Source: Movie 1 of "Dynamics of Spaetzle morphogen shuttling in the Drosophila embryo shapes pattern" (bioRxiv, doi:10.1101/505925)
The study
The authors film living early Drosophila embryos to ask how the pattern along the dorso-ventral (back-to-belly) axis is set up. At this stage the embryo is a syncytium: nuclei share one cytoplasm and divide rapidly together. The secreted ligand Spaetzle, in the fluid around the embryo, activates the receptor Toll, which causes the protein Dorsal (Dl) to enter nuclei.

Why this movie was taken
It is the basic whole-embryo recording from which nuclear Dorsal is later measured. The embryo carries Dl-GFP expressed under the endogenous Dl promoter, with no other perturbation described. Green is Dl-GFP; its level in nuclei is used as a readout of Toll signalling. Light Sheet time-lapse, single 3D view of the whole embryo, ventral side at the bottom. The study covers the last syncytial nuclear cycles (NC 12 to 14). Printed clock runs from 0 to 53 min over 44 frames, on average a little over 1 min apart. Scale bar 20 µm.

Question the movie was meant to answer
Where in the embryo is Dl-GFP seen in nuclei, and does its distribution or level change over time and through the nuclear cycles?

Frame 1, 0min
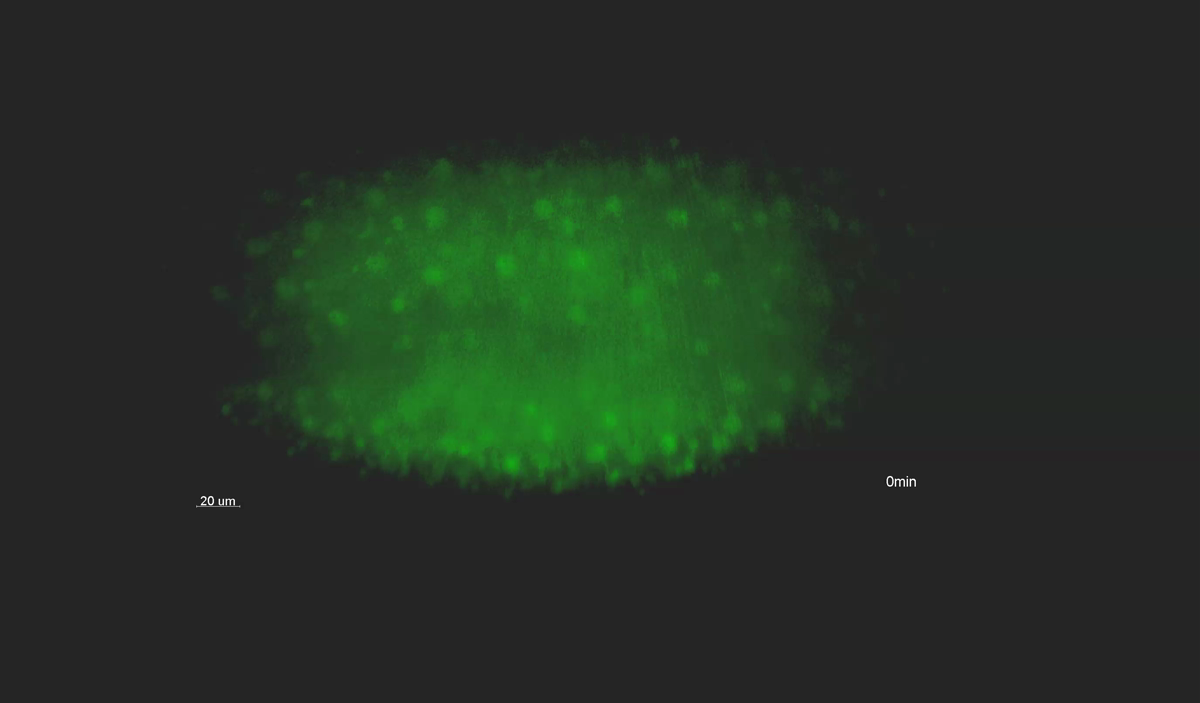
The early fly embryo is one large cell whose nuclei share a cortical layer of cytoplasm over a yolky core and divide nearly in step. The mother loads Dorsal, an NF-κB-type transcription factor, throughout this cytoplasm, where the inhibitor Cactus holds it. In known biology, proteases in the perivitelline fluid process Spaetzle mainly on the ventral side; Spaetzle binds Toll, Cactus is degraded, and freed Dorsal enters nuclei, where its dose selects mesodermal, neurogenic or dorsal gene programmes. Each mitosis breaks down the nuclear envelope enough to release Dorsal, so the gradient must be rebuilt every cycle. Dl-GFP therefore reports both where Toll is active and when nuclei can import and retain Dorsal.

At the start, Dorsal is mostly spread through the cytoplasm, seen as a broad haze, and no array of Dorsal-filled nuclei stands out ventrally. Small faint bodies dot the cortex all round: they look most crowded along the ventral margin, but similar ones, with their nearest visible neighbours roughly 17 µm away, lie laterally and dorsally, where Toll should be weak. Bodies over the whole cortex fit nuclei in or near mitosis, their opened envelopes letting in some Dorsal everywhere, better than Toll-driven import, which should be ventral. Yolk or cytoplasmic clumps remain possible; one frame cannot decide. Dimming toward one end may be optical, so I would not read it as less Dorsal there.

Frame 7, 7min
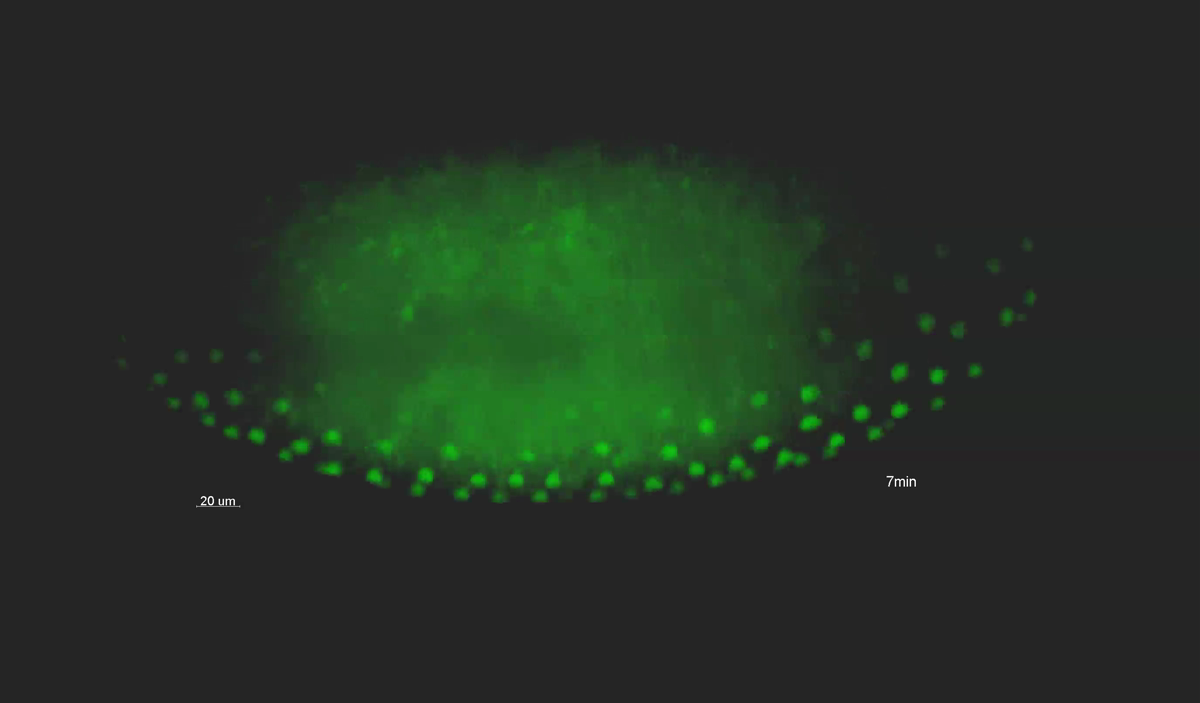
Ventral nuclei have begun a round of Dorsal import. None stand out along the cortex for several minutes; then, between about 5 and 6 min, a regular array appears along nearly the whole length of the embryo, and by 7 min its nuclei are brighter. This near-synchronous start fits envelopes re-forming after a shared mitosis, with Toll already active and Cactus being degraded ventrally, though no division is visible here. Nuclei toward one pole are already brighter at 6 min, so envelopes probably close there slightly earlier. Dorsal is strongest in the ventral nuclei, fades up the flanks and is undetectable dorsally, as expected if active Spaetzle is ventral. The higher reach near that pole may reflect the embryo's shape or tilt.

The nuclei extend well beyond the haze at both ends, so the haze does not map all the cytoplasm that holds Dorsal; its outline is probably partly optical. The scattered starting bodies faded over about 4 min, dorsally as well as ventrally, and before the array appeared. That argues against static yolk clumps and fits cortical nuclei giving up their Dorsal as they pass through mitosis.

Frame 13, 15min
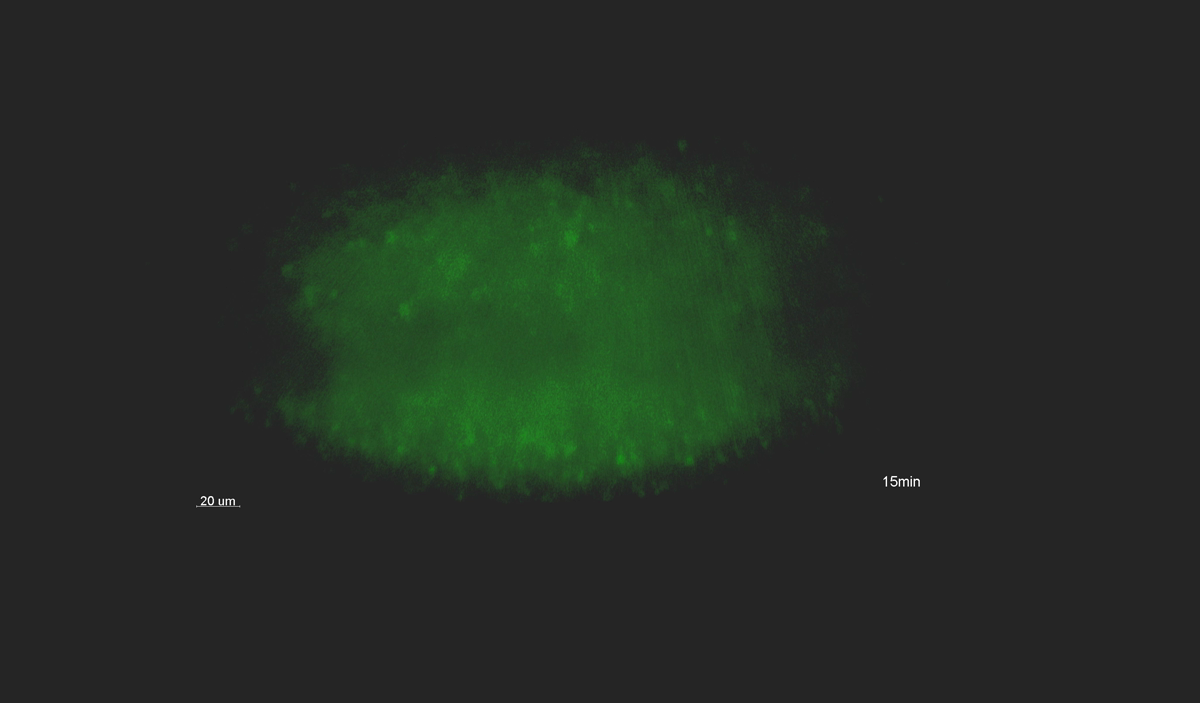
Ventral nuclei keep importing Dorsal until about 10 min, then lose it almost together as the embryo probably enters mitosis. Up to 10 min each nucleus stays in place while growing larger and brighter, and weaker nuclei appear on the lower flanks. Import therefore shows no clear plateau before it is cut off, and the ventral-to-dorsal gradient holds. Between 10 and 11 min the signal drops sharply, then fades until no ordered array remains at 15 min. Such speed along the whole embryo suits permeabilised envelopes releasing Dorsal into shared cytoplasm better than Toll shutting off or Dorsal being destroyed, though chromosomes are unlabelled. Nuclei at both poles dim with the rest, so no separately cycling pole cells hold Dorsal yet.

At 11 min faint bodies also ring the dorsal cortex, then fade. Dorsal nuclei excluded Dorsal moments before, so this is probably Dl-GFP entering opened nuclei or collecting around spindles, not dorsal Toll signalling. The similar bodies at the start were probably the same stage of the mitosis before, about 11 min earlier. The ventral nuclei of this round lie about 25 µm apart, close to the 26 µm expected at NC10 if the nuclear density measured at NC14 in other embryos (PMC5374399) is halved for each earlier cycle.

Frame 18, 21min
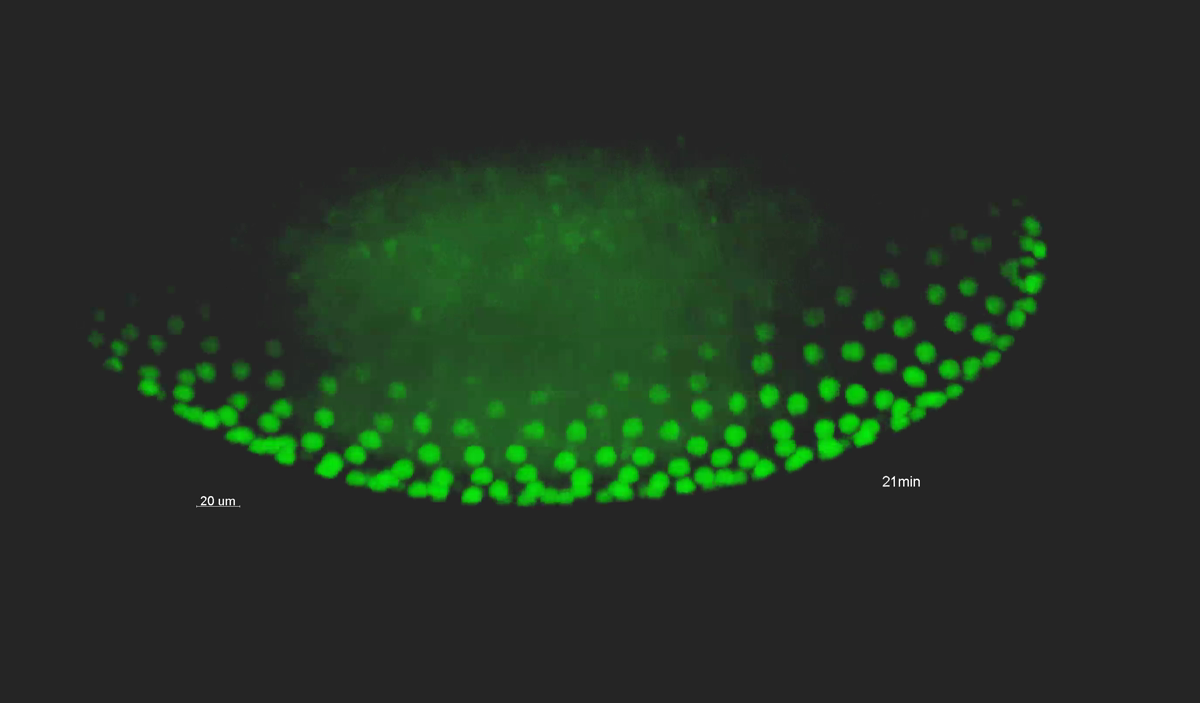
Ventral nuclei have started a second round of Dorsal import, so Toll signalling evidently outlasted the loss of nuclear signal, as the earlier note proposed. Small, faint nuclei appear along nearly the whole ventral side between 15 and 16 min, about 10 min after the previous array formed, with those toward the same pole again ahead. That suits a syncytial cycle, with envelopes re-forming after a mitotic wave. The nuclei now lie about 19 µm apart against 25 µm before, as one intervening division would produce, which makes this probably NC11. They then stay in place, growing larger and brighter, fastest up to about 18 min and more gradually to 21 min. The most ventral ones look uniformly bright, but the display compresses bright values and could hide a continuing rise.

The gradient returns in the same orientation, and dorsal nuclei stay undetectable. Weak rows higher on the flanks become visible later, probably because their slower import crosses detection later, not because Dorsal spreads from nucleus to nucleus. The ventral haze thins as nuclei fill, consistent with Dorsal leaving the cytoplasm; this part of the haze is therefore probably cytoplasmic Dorsal.

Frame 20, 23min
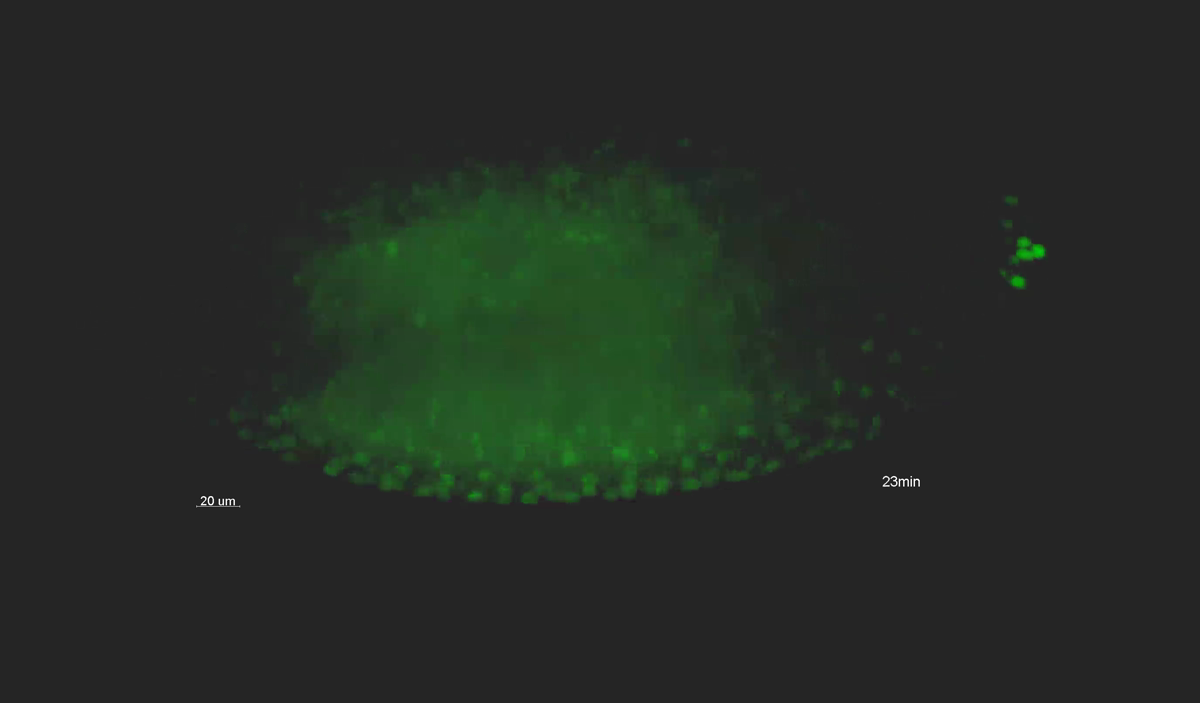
Ventral nuclei lose Dorsal almost together again, about 11 min after the previous loss, so the syncytium has probably entered its next mitosis. Within about a minute after 21 min the large, smooth nuclei become small, faint, irregular bodies, and Dorsal-positive bodies briefly dot the dorsal cortex as before, consistent with opened envelopes letting Dorsal redistribute. By 23 min the remaining bodies have faded at both ends but persist mid-ventrally. This fits the mitotic waves known to start at the poles (PMC3616919), although stronger signal there may simply take longer to fade.

A small cluster at one pole keeps bright nuclear Dorsal throughout. These are probably pole cells, the germline precursors, which have their own membranes and divide out of step with the syncytium; that pole would then be posterior, and it is the end that led both refillings. No such cluster survived the loss at 11 min. That fits pole cells having cut themselves off in between, since they are known to cellularise around NC10 (PMC9812407). Their persistence argues against bleaching or a global stop in Toll signalling. By 21 min the high reach of signal at this end therefore probably includes pole cells.

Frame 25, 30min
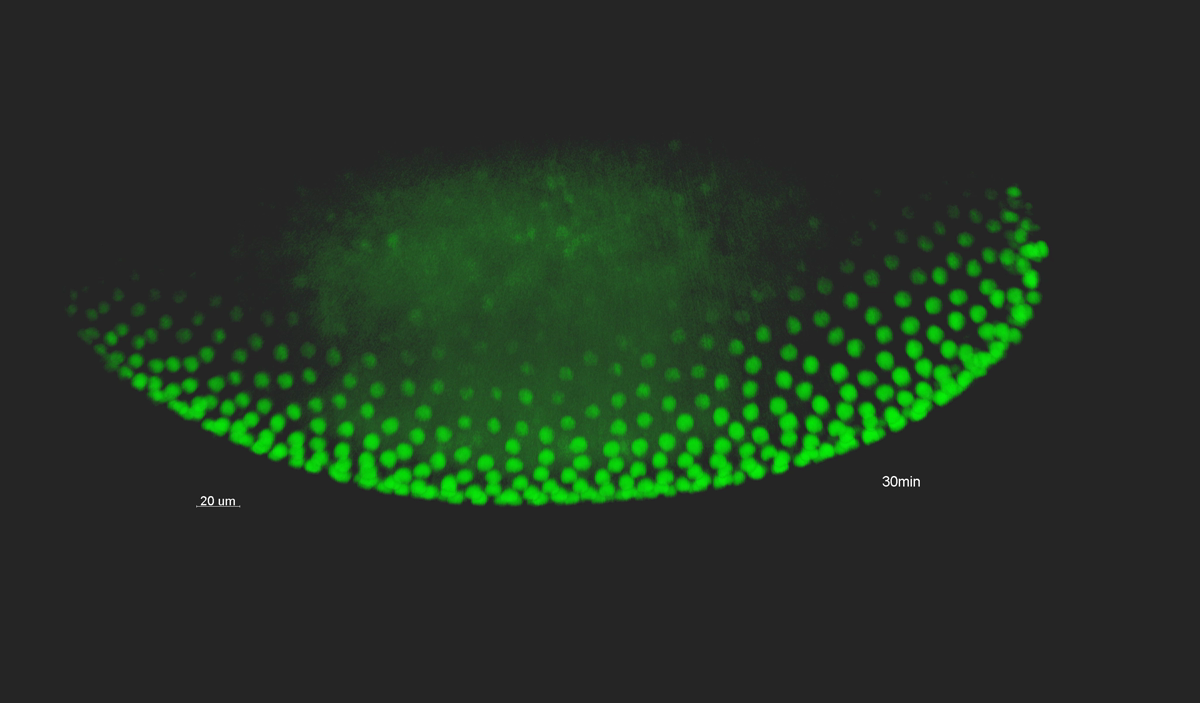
Ventral nuclei have begun a third round of Dorsal import, so the gradient is again being rebuilt after a probable mitosis. The last mid-ventral bodies fade by 26 min, leaving a ventral haze that is probably released Dorsal. By 27 min an array of small nuclei lines the ventral cortex, about 11 min after the previous onset. They brighten steeply within the next minute or so and keep enlarging to 30 min, while the ventral haze thins. Such quick filling suggests that Cactus-free Dorsal was already waiting for the envelopes to close. The nuclei are now about 14 µm apart, again as expected after one more division and close to the NC12 spacing.

At 27 min nuclei toward the probable posterior look larger and brighter than mid-ventral ones. That region also lost its signal early, which favours the mitotic wave over simply slower fading of the stronger mid-ventral signal. The anterior faded early too but is not ahead on refilling, so only the posterior shows the full sequence here. The gradient keeps its orientation, with weaker nuclei emerging on the flanks and none dorsally. The probable pole cells stayed bright through the gap, supporting their independent cycle.

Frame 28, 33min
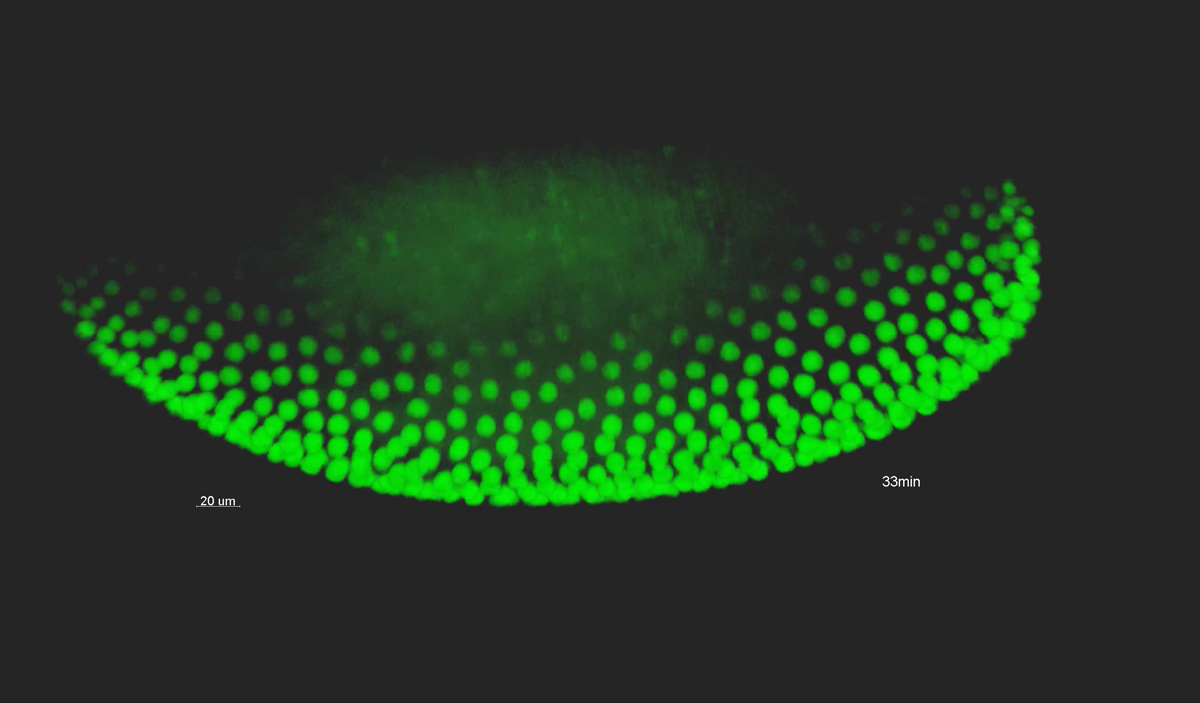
Ventral nuclei are still importing Dorsal, about 6 min into this interphase, so Toll signalling and nuclear import remain active. Each nucleus holds its place while swelling and brightening, mostly up to 32 min, with little further change by 33 min. That slowing could mean that import is nearing balance with export, but the most ventral nuclei look saturated, so a continuing rise there could be hidden.

Weakly labelled flank nuclei enlarge too, so the swelling probably reflects general interphase growth through import of many proteins, rather than Dorsal alone. These flank nuclei gain signal yet stay much dimmer than ventral ones, and the dorsal side still shows no array: the gradient gains amplitude without obviously moving dorsally.

The ventral haze thins again as nuclei fill, while the haze higher in the mid-embryo persists. The latter is probably yolk autofluorescence or Dorsal still retained by Cactus. The probable pole cells are now hard to distinguish from the bright neighbouring nuclei, so their state is unclear.

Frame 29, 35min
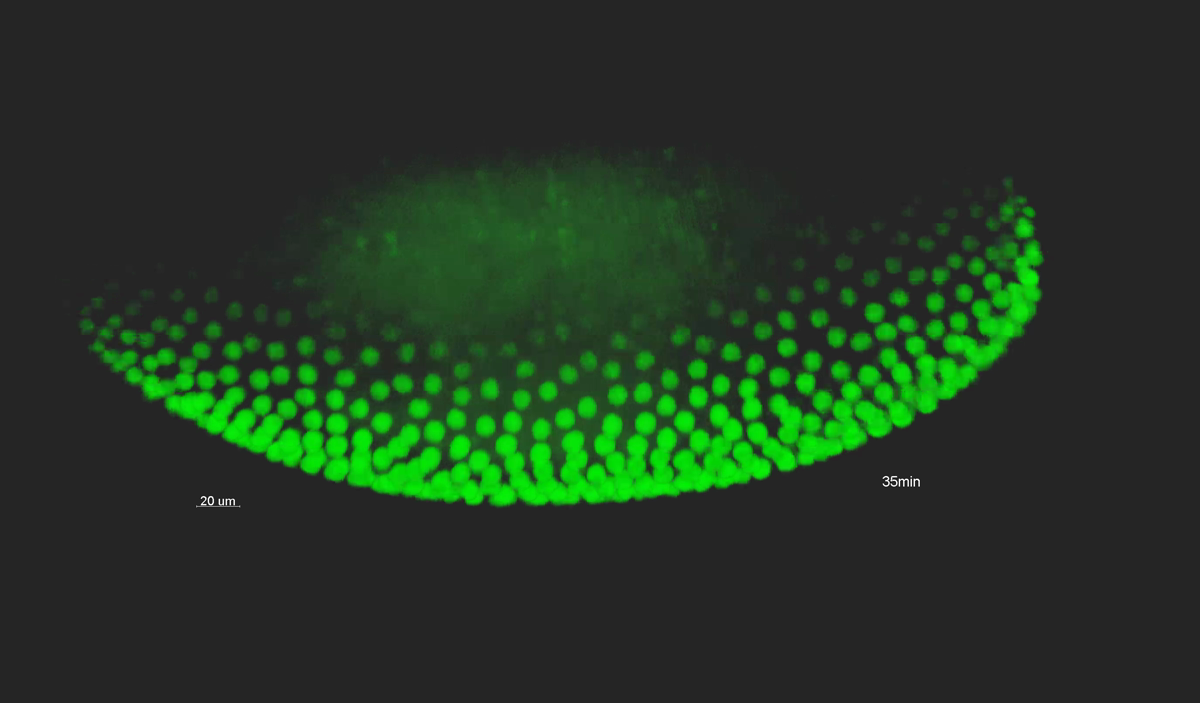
The nuclei toward both ends have begun to lose Dorsal, so this import phase is probably ending and a mitotic wave starting at the poles. By 35 min the outermost nuclei are dimmer, smaller and less smooth, and some weak ones have nearly vanished, while mid-ventral nuclei remain large and bright. Saturation could hide a ventral loss, but similarly weak mid-embryo flank nuclei change much less, so the difference is not only one of starting brightness. This strengthens the wave interpretation of the previous gap.

The fading nuclei keep their positions and have not visibly divided, which suits envelopes just becoming leaky, with Dorsal draining into the shared cytoplasm. A local fall in Toll signalling is possible, but its appearance at both ends makes it less likely.

Loss starts about 8 min after this array appeared, against roughly 5 and 6 min in the previous rounds. The longer filling time fits the known lengthening of syncytial interphases and gives nuclei more time to accumulate Dorsal.

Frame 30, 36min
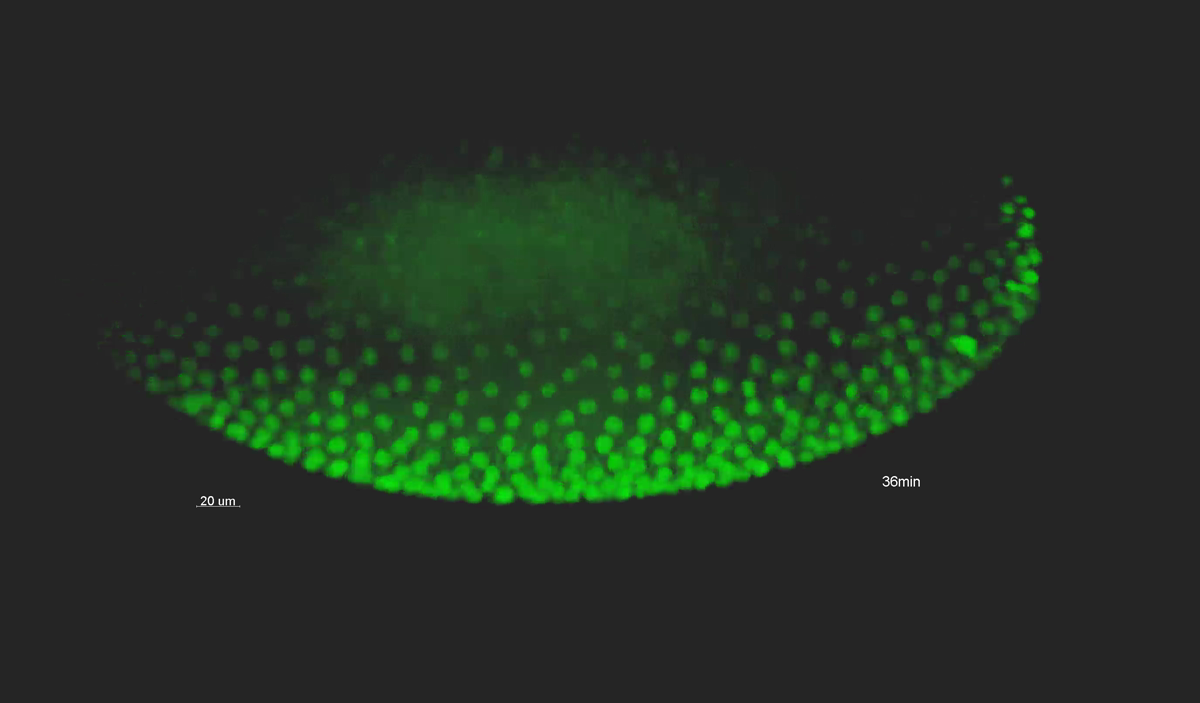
Ventral nuclei all along the embryo are now losing Dorsal, so the probable mitotic entry that began at the poles has reached the middle within about a minute. Mid-ventral nuclei, still full at 35 min, are dimmer, smaller and less round, while those toward both ends have faded further. They hold their places without visibly dividing, and haze brightens between them, consistent with leaky envelopes releasing Dorsal into the shared cytoplasm. Faint bodies also reappear along the dorsal cortex, as at the previous losses. This loss comes about 14 min after the last, against 11 min before, supporting a lengthening cycle.

The ventral-to-dorsal gradient survives in the draining nuclei, so release has not yet evened out Dorsal.

As their neighbours dim, the probable pole cells stand out again at the posterior tip, still bright. One large, irregular bright body remains on the posterior ventral flank; it may be a displaced pole cell or an abnormal, perhaps clumped, nucleus that missed this mitosis.

